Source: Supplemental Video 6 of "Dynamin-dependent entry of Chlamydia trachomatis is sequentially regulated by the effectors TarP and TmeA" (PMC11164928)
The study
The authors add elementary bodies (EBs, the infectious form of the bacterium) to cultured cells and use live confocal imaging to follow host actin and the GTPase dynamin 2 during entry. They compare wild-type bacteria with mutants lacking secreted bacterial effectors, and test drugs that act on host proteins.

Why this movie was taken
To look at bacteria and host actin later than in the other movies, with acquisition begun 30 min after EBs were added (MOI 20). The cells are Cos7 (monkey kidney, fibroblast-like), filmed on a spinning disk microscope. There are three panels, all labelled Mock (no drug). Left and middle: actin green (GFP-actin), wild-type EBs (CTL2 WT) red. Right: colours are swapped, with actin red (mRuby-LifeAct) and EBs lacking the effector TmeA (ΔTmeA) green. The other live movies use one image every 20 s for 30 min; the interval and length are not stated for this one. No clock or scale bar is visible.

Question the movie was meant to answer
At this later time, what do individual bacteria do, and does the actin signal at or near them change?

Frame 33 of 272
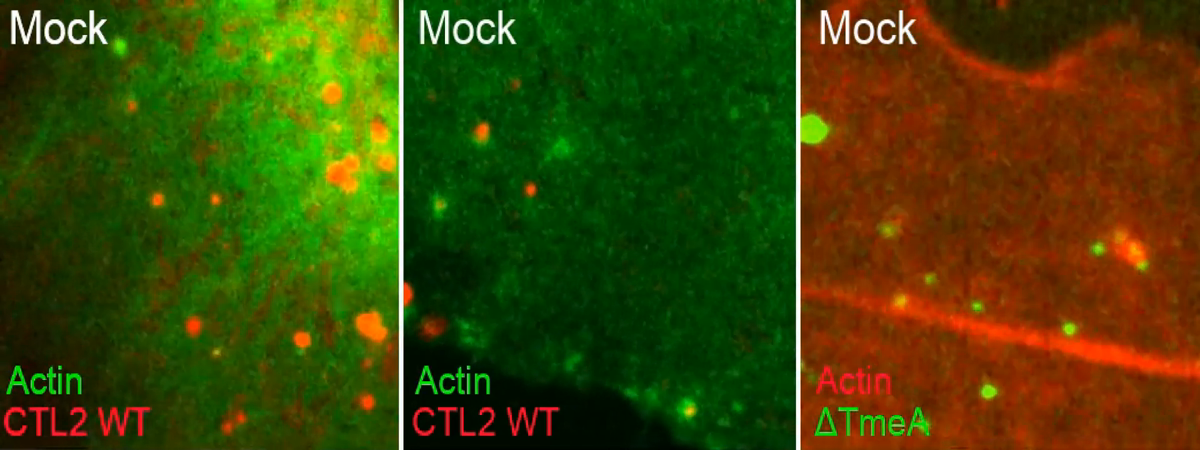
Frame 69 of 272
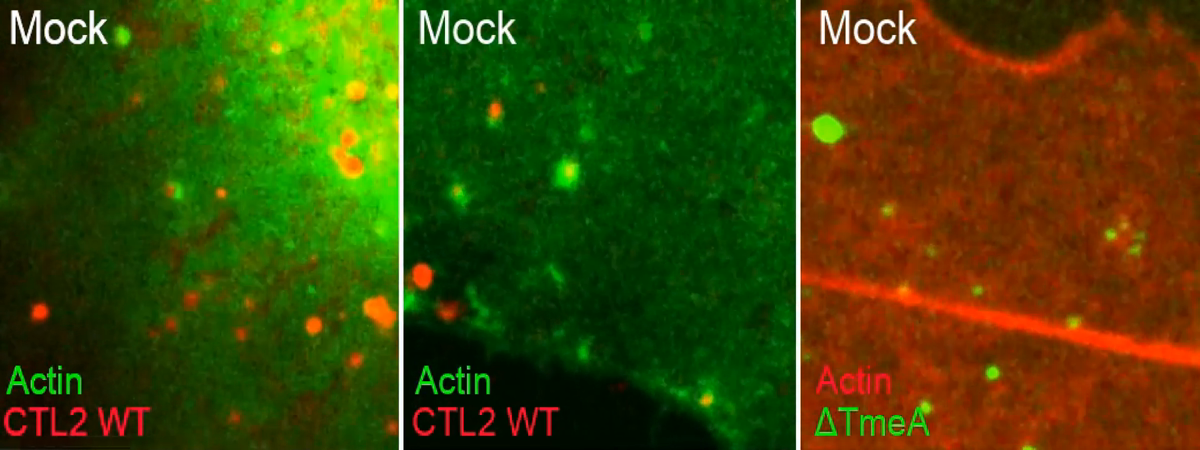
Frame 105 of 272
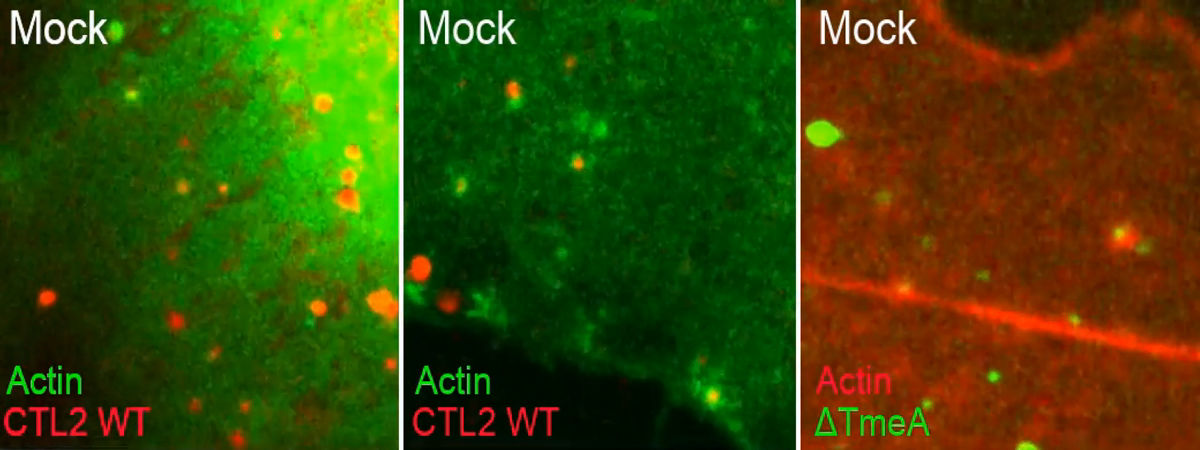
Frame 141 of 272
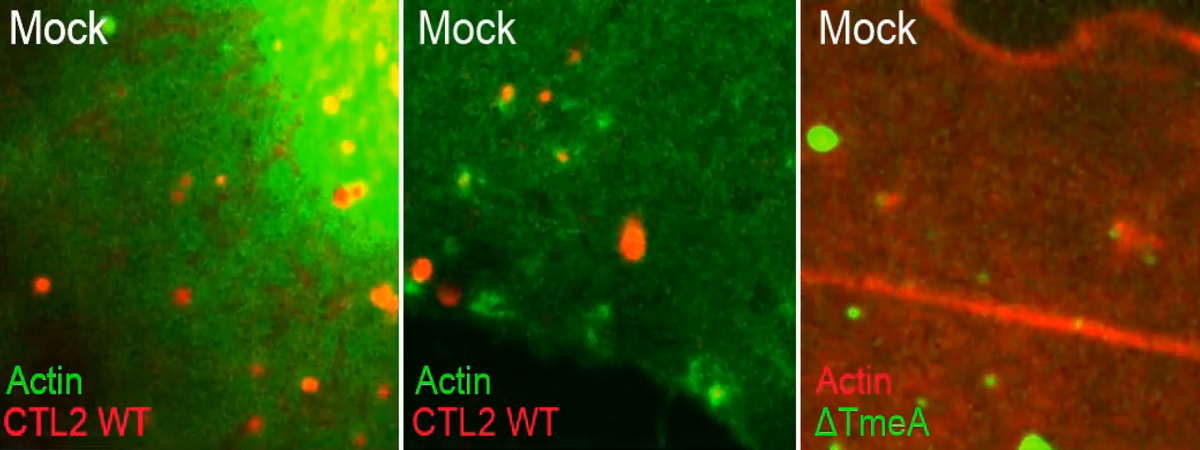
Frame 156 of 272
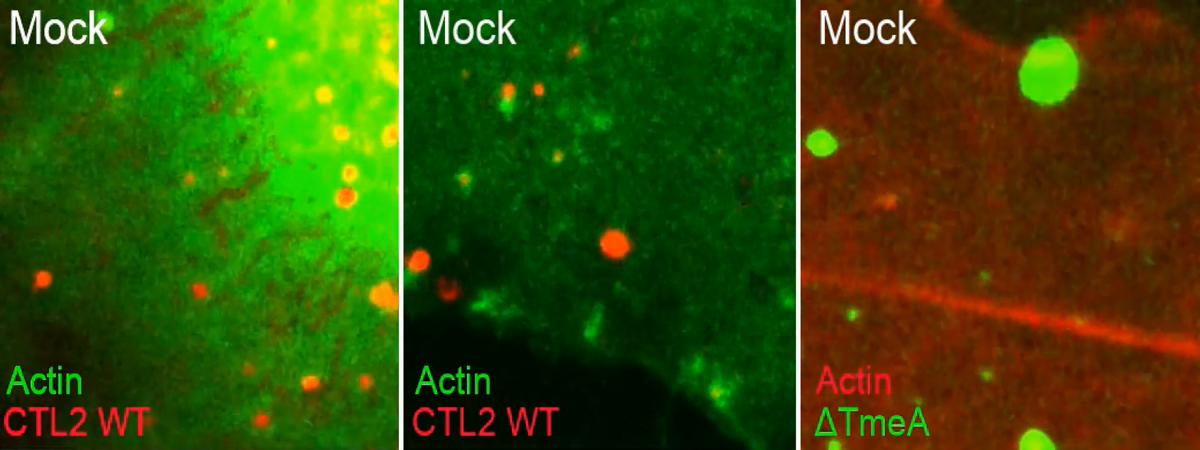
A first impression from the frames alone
Without TmeA, host actin repeatedly assembles and collapses at the same bacterial sites, out of step with each other. Seen: LifeAct flares and is lost several times at fixed sites, reaching about two to three times the surrounding signal. One site can peak while the other is dim. Known: actin recruitment to an entering EB is usually described as one transient. Inference: TarP or residual effector activity may keep restarting entry attempts that fail at scission when dynamin 2 is poorly activated. Alternatively, these are flashes around already internalised vacuoles. Either reading means that actin loss alone cannot be scored as completed entry.

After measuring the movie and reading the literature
Host actin flashes repeatedly at lingering Chlamydia
In one cell filmed from 30 minutes after infection, host actin brightened and faded about ten times at each of two spots holding Chlamydia that lack TmeA, while other bacteria in that cell drew actin once or never; the film does not show whether the missing protein, or even the same bacterium, is the cause.

The tests that would decide the cause cannot be run on this movie: dynamin and membrane markers, inside-outside staining, and wild type or complemented bacteria with the same actin probe. What follows is one cell.

The first reader saw actin come and go at the same bacterial sites. That is confirmed at 2 of 6 scorable sites. The movie has 89 distinct images, about 30 minutes if taken every 20 s. With drift corrected and LifeAct divided by local background, the solitary site shows ten flashes and the pair-plus-doublet cluster eleven, two to three times the surroundings, at irregular intervals of 40-380 s. A second detector agrees on ten at the solitary site. Two limits matter. Actin does not always vanish between peaks: demanding a near-complete fall leaves seven bursts and two. And the cluster holds several EBs, while at the solitary site the EB is barely visible by the last flashes, so 'the same bacterium' is likely early and unproved late.

In the same cell three EBs stayed quiet, though one was poorly tracked, and one late arrival flashed once. Five of 47 control windows passed the threshold, mainly around one spot that flashed once. The two sites are not synchronous; alternation is not established.

Some measurements go against a cause tied to the bacteria or to TmeA. In Video 7, six of sixteen flashes had no clear EB and one such place flashed three times; EB-associated places there repeat only twice. In the wild-type panel, mostly lasting patches, the detector also splits some sites into three or four episodes, although edge contamination and a different probe make this a poor rate. Since four of six scorable ΔTmeA sites did not repeat, lacking TmeA is not sufficient.

My preferred reading, at about 40%, is actin flashing on a closed or nearly closed vacuole; failed and restarted entry is about 25%, and EB-independent actin puncta about 20%. The fading of the EB could be entry or bleaching, since silent EBs fade too.

The source paper already says in this movie's legend that some EBs show 'defective and sporadic recruitment'. I found no count or timing of repeats; Fig. 6, the only figure I opened as an image, aligns events on one peak. A report of flashing phagosomes that I recall but could not retrieve may be the closest precedent. What remains is modest: at a few late sites, one actin rise and fall was not the last.

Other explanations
1) Failed entry restarted by TarP because dynamin 2 is poorly activated without TmeA (reader's idea; about 25%). For: the source calls late EBs incompetent with defective, sporadic recruitment. Against: in the one cell, 4 of 6 scorable ΔTmeA sites did not repeat, so TmeA loss is not sufficient; Fig. 6 reports faster turnover, not repeats; the WT middle panel has sites that the detector splits into 3-4 episodes, e.g. (184,170) at frames 65-152, 187-206, 221-236, 248-272. That WT measure is contaminated by the cell edge and uses GFP-actin, but it counts against a TmeA-specific cause. Left WT panel was not measured.
2) Spontaneous host actin puncta or endosome flashes independent of EBs (about 20%). For: 6 of 16 Video 7 flashes lack a clear EB and one such place flashed three times, which partly meets the reader's own refutation; 1 of 25 here. Against: 24 of 25 here have EB signal nearby and most of the 47 control windows are quiet.
3) Different EBs at each flash (about 10%). Against: by eye no new bright EB precedes flashes at the solitary site, whereas the arrival at frame 173 is obvious. Dim or out-of-focus EBs are not excluded, and the cluster has several EBs.
4) Focus, scaling or bleed-through (about 5%). Against: local ratios, non-synchronous sites, green falling while red rises.

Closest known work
Nearest opened: PMC11164928 (the source): same movie, same EBs described as giving 'sporadic' actin recruitment; what is left as new is only the count, timing and clustering at 2 sites. PMC12203932 (opened by keyword): review of TarP and TmeA; passages seen describe recruitment and turnover, no recurrence. Abstract only: PMC5056443, actin cycling on and off mitochondria, a different organelle; PMC7744523, F-actin around phagosomes must disappear before lysosome fusion; PMC2920849, Arp2/3 actin at Cryptococcus phagosomes. LEAD FROM MEMORY, not found by my searches and not opened: Yam and Theriot 2004, repeated actin 'flashing' on epithelial phagosomes with Listeria or beads. If recalled correctly it is the closest precedent.

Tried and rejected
Whole-panel registration gave unreliable x shifts, so the fibre was used for y and wide windows for x. Full-return counting gave 7 and 2 bursts and is reported beside the peak counts, not discarded. The green tracker jumped between EBs in the cluster and wandered for (122,291). A detector run that printed nothing was redone. No clear period in autocorrelation. WT versus ΔTmeA rates not compared: one ΔTmeA cell, different probes, detector contaminated by the WT cell edge. First report said the flashes lie 'a few px' from the EB and that only one Video 7 place repeated; both corrected.

